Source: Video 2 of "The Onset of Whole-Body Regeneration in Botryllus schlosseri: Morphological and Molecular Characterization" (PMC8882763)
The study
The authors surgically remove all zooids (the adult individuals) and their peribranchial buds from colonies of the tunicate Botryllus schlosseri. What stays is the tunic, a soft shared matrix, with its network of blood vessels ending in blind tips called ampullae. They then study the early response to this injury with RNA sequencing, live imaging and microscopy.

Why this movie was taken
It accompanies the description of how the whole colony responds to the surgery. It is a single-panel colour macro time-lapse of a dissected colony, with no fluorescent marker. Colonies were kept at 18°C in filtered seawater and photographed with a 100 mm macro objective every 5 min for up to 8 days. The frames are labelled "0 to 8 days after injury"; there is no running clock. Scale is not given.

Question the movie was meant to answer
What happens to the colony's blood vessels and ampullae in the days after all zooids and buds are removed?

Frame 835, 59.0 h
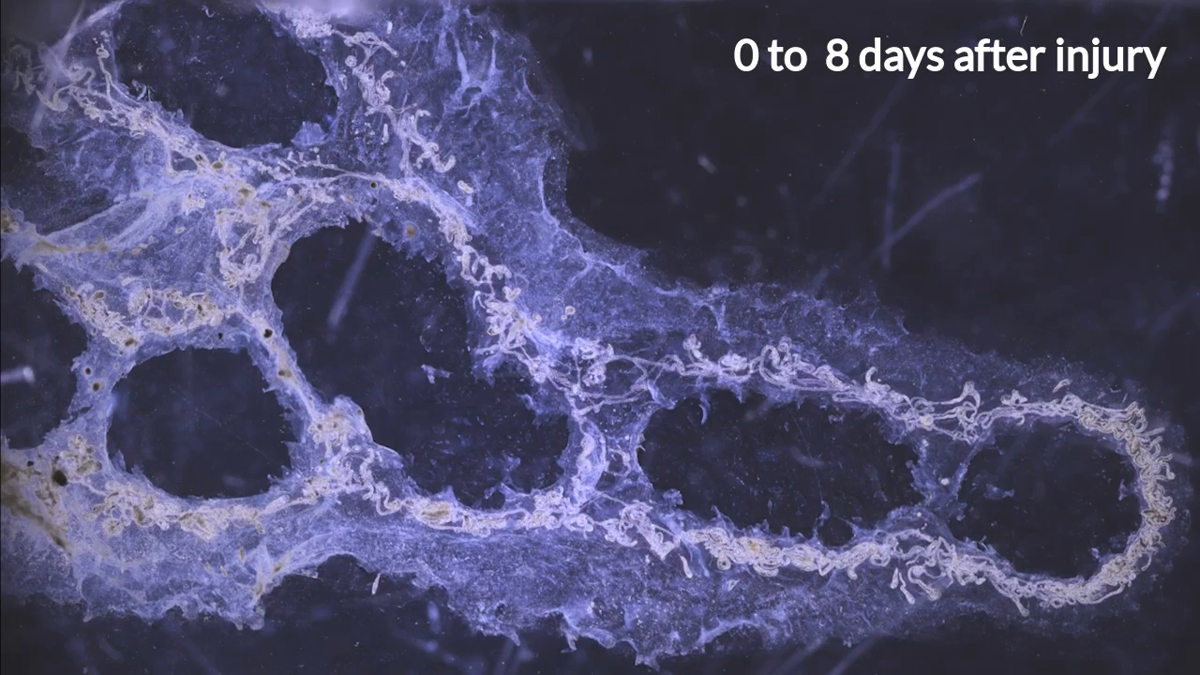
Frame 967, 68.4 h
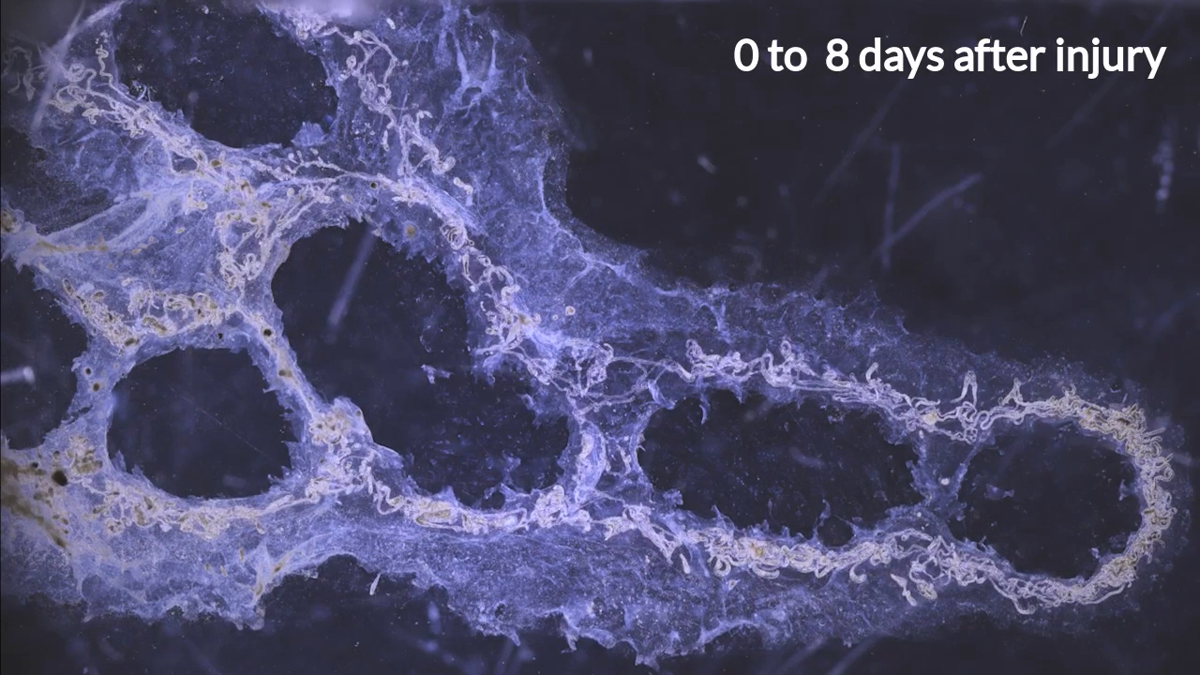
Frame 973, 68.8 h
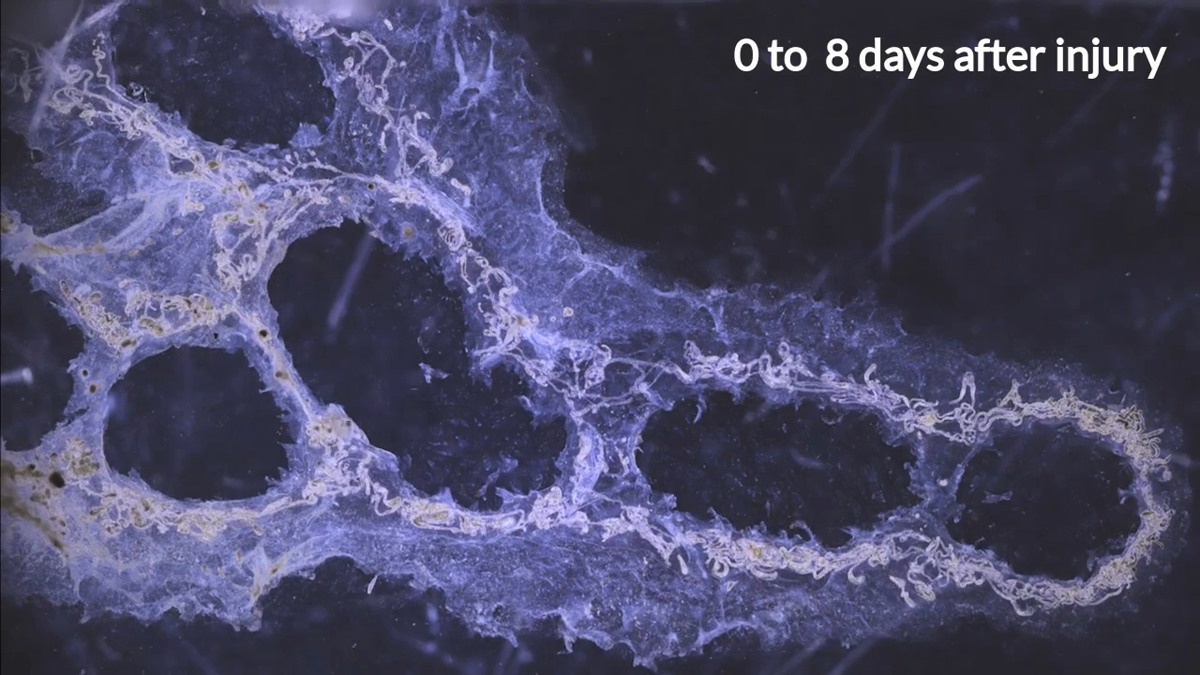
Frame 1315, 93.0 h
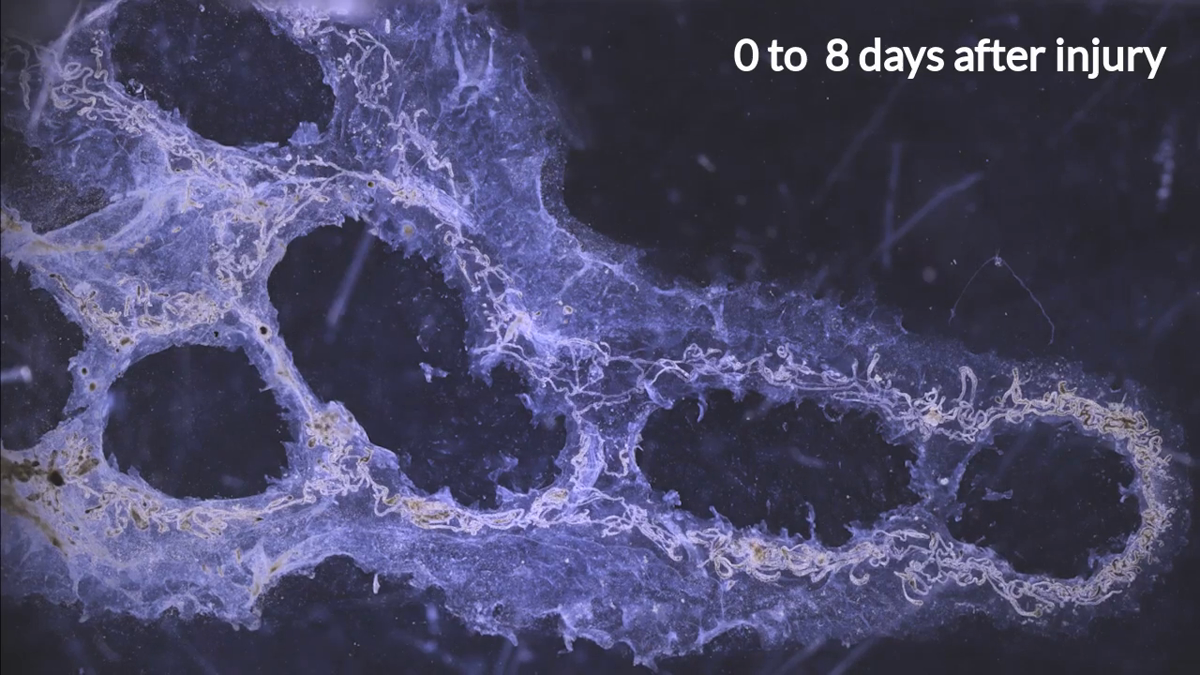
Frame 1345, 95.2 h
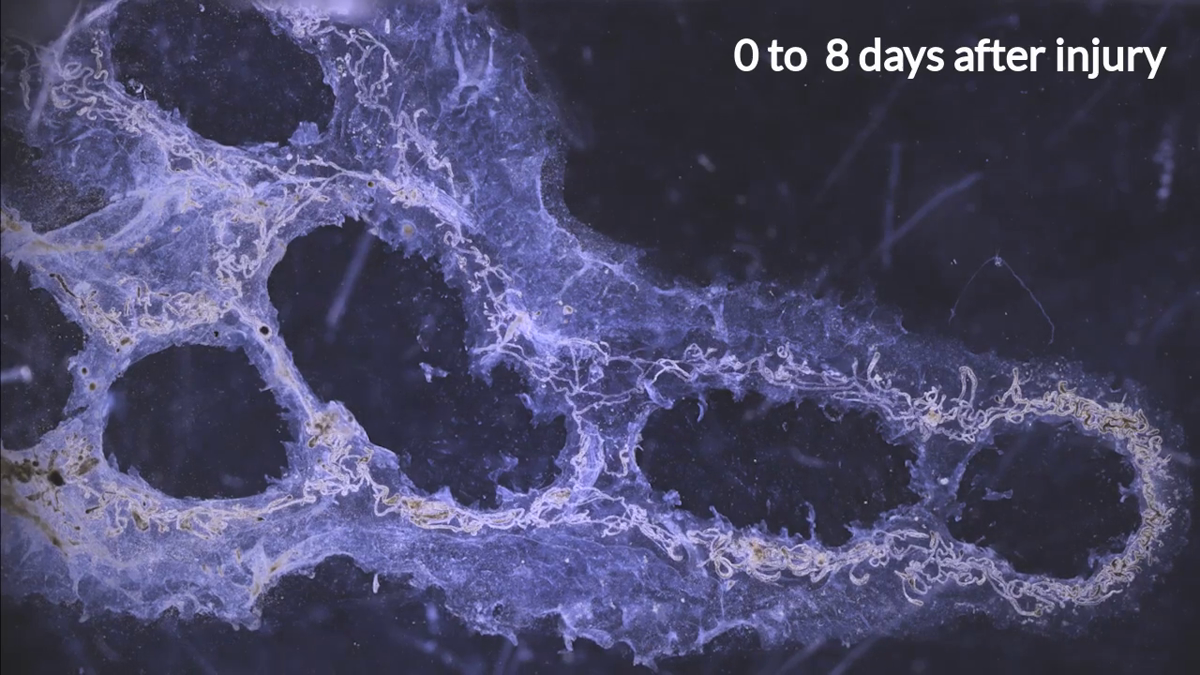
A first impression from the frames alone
A stranded ampulla remnant stays put for six days, gains a dark core and a pale halo, and outlasts the tunic around it. Seen: from about 43.8 h a small ring-like bulb, apparently a leftover ampulla, stops retracting and stays in place. Its core is dark by about 120 h. A pale halo forms beside it from about 126 h and is larger by 137-148 h. When the surrounding tunic is stripped by 148.7 h, the halo goes, but the core remains in place to 192 h with no visible vessel. Established: ampullae are the adhesive ends of the vasculature. Inference: this remnant is probably bonded to the substrate, which could explain both its failure to retract and its survival. The halo could be escaped haemocytes, recruited tunic cells or microbes feeding on a dead remnant. If the core is alive, it is an isolated vascular fragment of the kind that could test the minimum unit able to regenerate.

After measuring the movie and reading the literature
Cut-off vessel remnant sits inert; halo grows separately
When a sea squirt colony pulled in its blood vessels, one ampulla remnant lost its visible link and lay almost unchanged for six days; the pale halo grew from a separate white speck and washed away, and neither feature shows that the remnant was alive late on.

After its zooids are removed, the colony pulls its ampullae inward. One small knot of ampulla in the outer tunic does not follow. It is a real, single object, followed from the collapse of the ampulla at 36-43 h to 192 h and moving no more than about 2 px. This is one remnant in one colony.

Three parts of the description need correcting. First, a vessel still joins it to the network until about 44 h, and disappears by about 45 h. Second, its centre is grey from the outset and darkens only modestly and unevenly (core-to-ring 0.69, 0.78, then 0.55). Third, the halo starts as a separate white speck about 9 px away, plain at 69 h, steady to 113 h, then spreading onto the bulb and reaching 138 px by 148 h. It is lost with the overlying sheet at 148.3-148.7 h. A second dark-cored remnant nearby faded by about 127 h with no such halo, so only one of two persists with a halo.

Is the core alive? That cannot be settled without a stain. Soon after the vessel is lost, a small ring-like piece leaves the bulb and wanders for 30 h before fading, which suggests living tissue at first. Later the bulb changes little more than a fixed spot or bare strand, while the same measure detects the growing bud and early remodelling vessels. But late network vessels are equally still, so quiescent life is not excluded. Inert strands also survive the stripping, so survival is not evidence of life either. Substrate bonding is untested and not needed to explain failure to retract. No bud forms, and earlier work found no zooids from vasculature alone in 128 cases.

The better lead is incidental. In magnified Video 3, from the same colony, a blind vessel branch separates at about 17 h, shortens and moves freely, meets the network at about 67 h and looks continuous with it by 78-81 h. Two of two freed pieces moved; one of two returned. The paper attributes moving fragments to zooid leftovers; some may come from vessels. True fusion, lineage and repeat in another colony are untested, and neither piece was seen to bud.

The source text, figures and supplements examined do not report this; several other figures were not opened. Overall: a real but largely ordinary leftover of vessel regression, with a halo of unknown nature.

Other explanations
(a) Living, quiescent sealed fragment to 192 h. FOR: early shedding; late living vessels are also still. AGAINST: no growth, contraction or bud in 1 of 1. 0.35.
(b) Halo is haemocytes escaping the bulb. FOR: it finally abuts the bulb. AGAINST: starts 9 px away, about 50 h before contact. 0.1.
(c) Microbial or protist growth. FOR: stationary speck then rapid spread, loosely held; granular edge material increases by eye. AGAINST: no stain; gap speckle flat (11.7-13.1); second dot (607,272) grew by eye but its measured area did not rise (contaminated by tunic); the second remnant has no halo. 0.45. Tunic cells or settled particles 0.45.
(d) Substrate bonding explains failure to retract. FOR: fixed and resists stripping. AGAINST: a lost vessel is enough; contact untested. 0.4.
(e) Vessel below resolution. AGAINST: clearly resolved until 44 h, none seen later. 0.1.
(f) Different debris. Rejected by tracking. 0.03.
(g) Drift, splice or exposure. Jumps at 20.8-21.2, 68.4, 148.3-148.7 and 167 h are real; the vessel loss (44-45 h) and halo spread (113-127 h) lie between them, but the speck's first step and the stripping do not.

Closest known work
Nearest opened: PMC8675491 (Nourizadeh 2021; passages). Same species and surgery: global vessel regression then re-extension, no zooid from vasculature alone (0 of 128), secondary buds on <=3.4 mm2 vasculature not surviving, increased pigmentation at day 12, bud tissue migrating and re-attaching. Left as new in the passages read: an ampulla remnant that loses its vessel, and a vessel piece that leaves and returns.
PMC8882763 (opened): migrating fragments fuse with vessels, claimed zooid origin.
PMC3988187 (opened by passages): resident vascular cells regenerate vessels and ampullae; passages do not treat isolated remnants.
PMC7477574 and PMC4173039 (search openings only): regeneration from vessel fragments in Botrylloides; vessel sprouting in Botryllus.

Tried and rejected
Late core as new debris: rejected. Halo as outflow from the bulb: disfavoured. First core tracker discarded: its minimum jumped to the gap between bulb and satellite. Second-dot area and gap speckle showed no rise. Glass-scratch NCC (0.07-0.32) has too little contrast and is not used. A possible isolated ampulla in Video 5 proved connected on finer frames. A rod at (613,330) loses its visible vessel at about 44 h and touches the network by about 51 h, suggestive only and not counted.

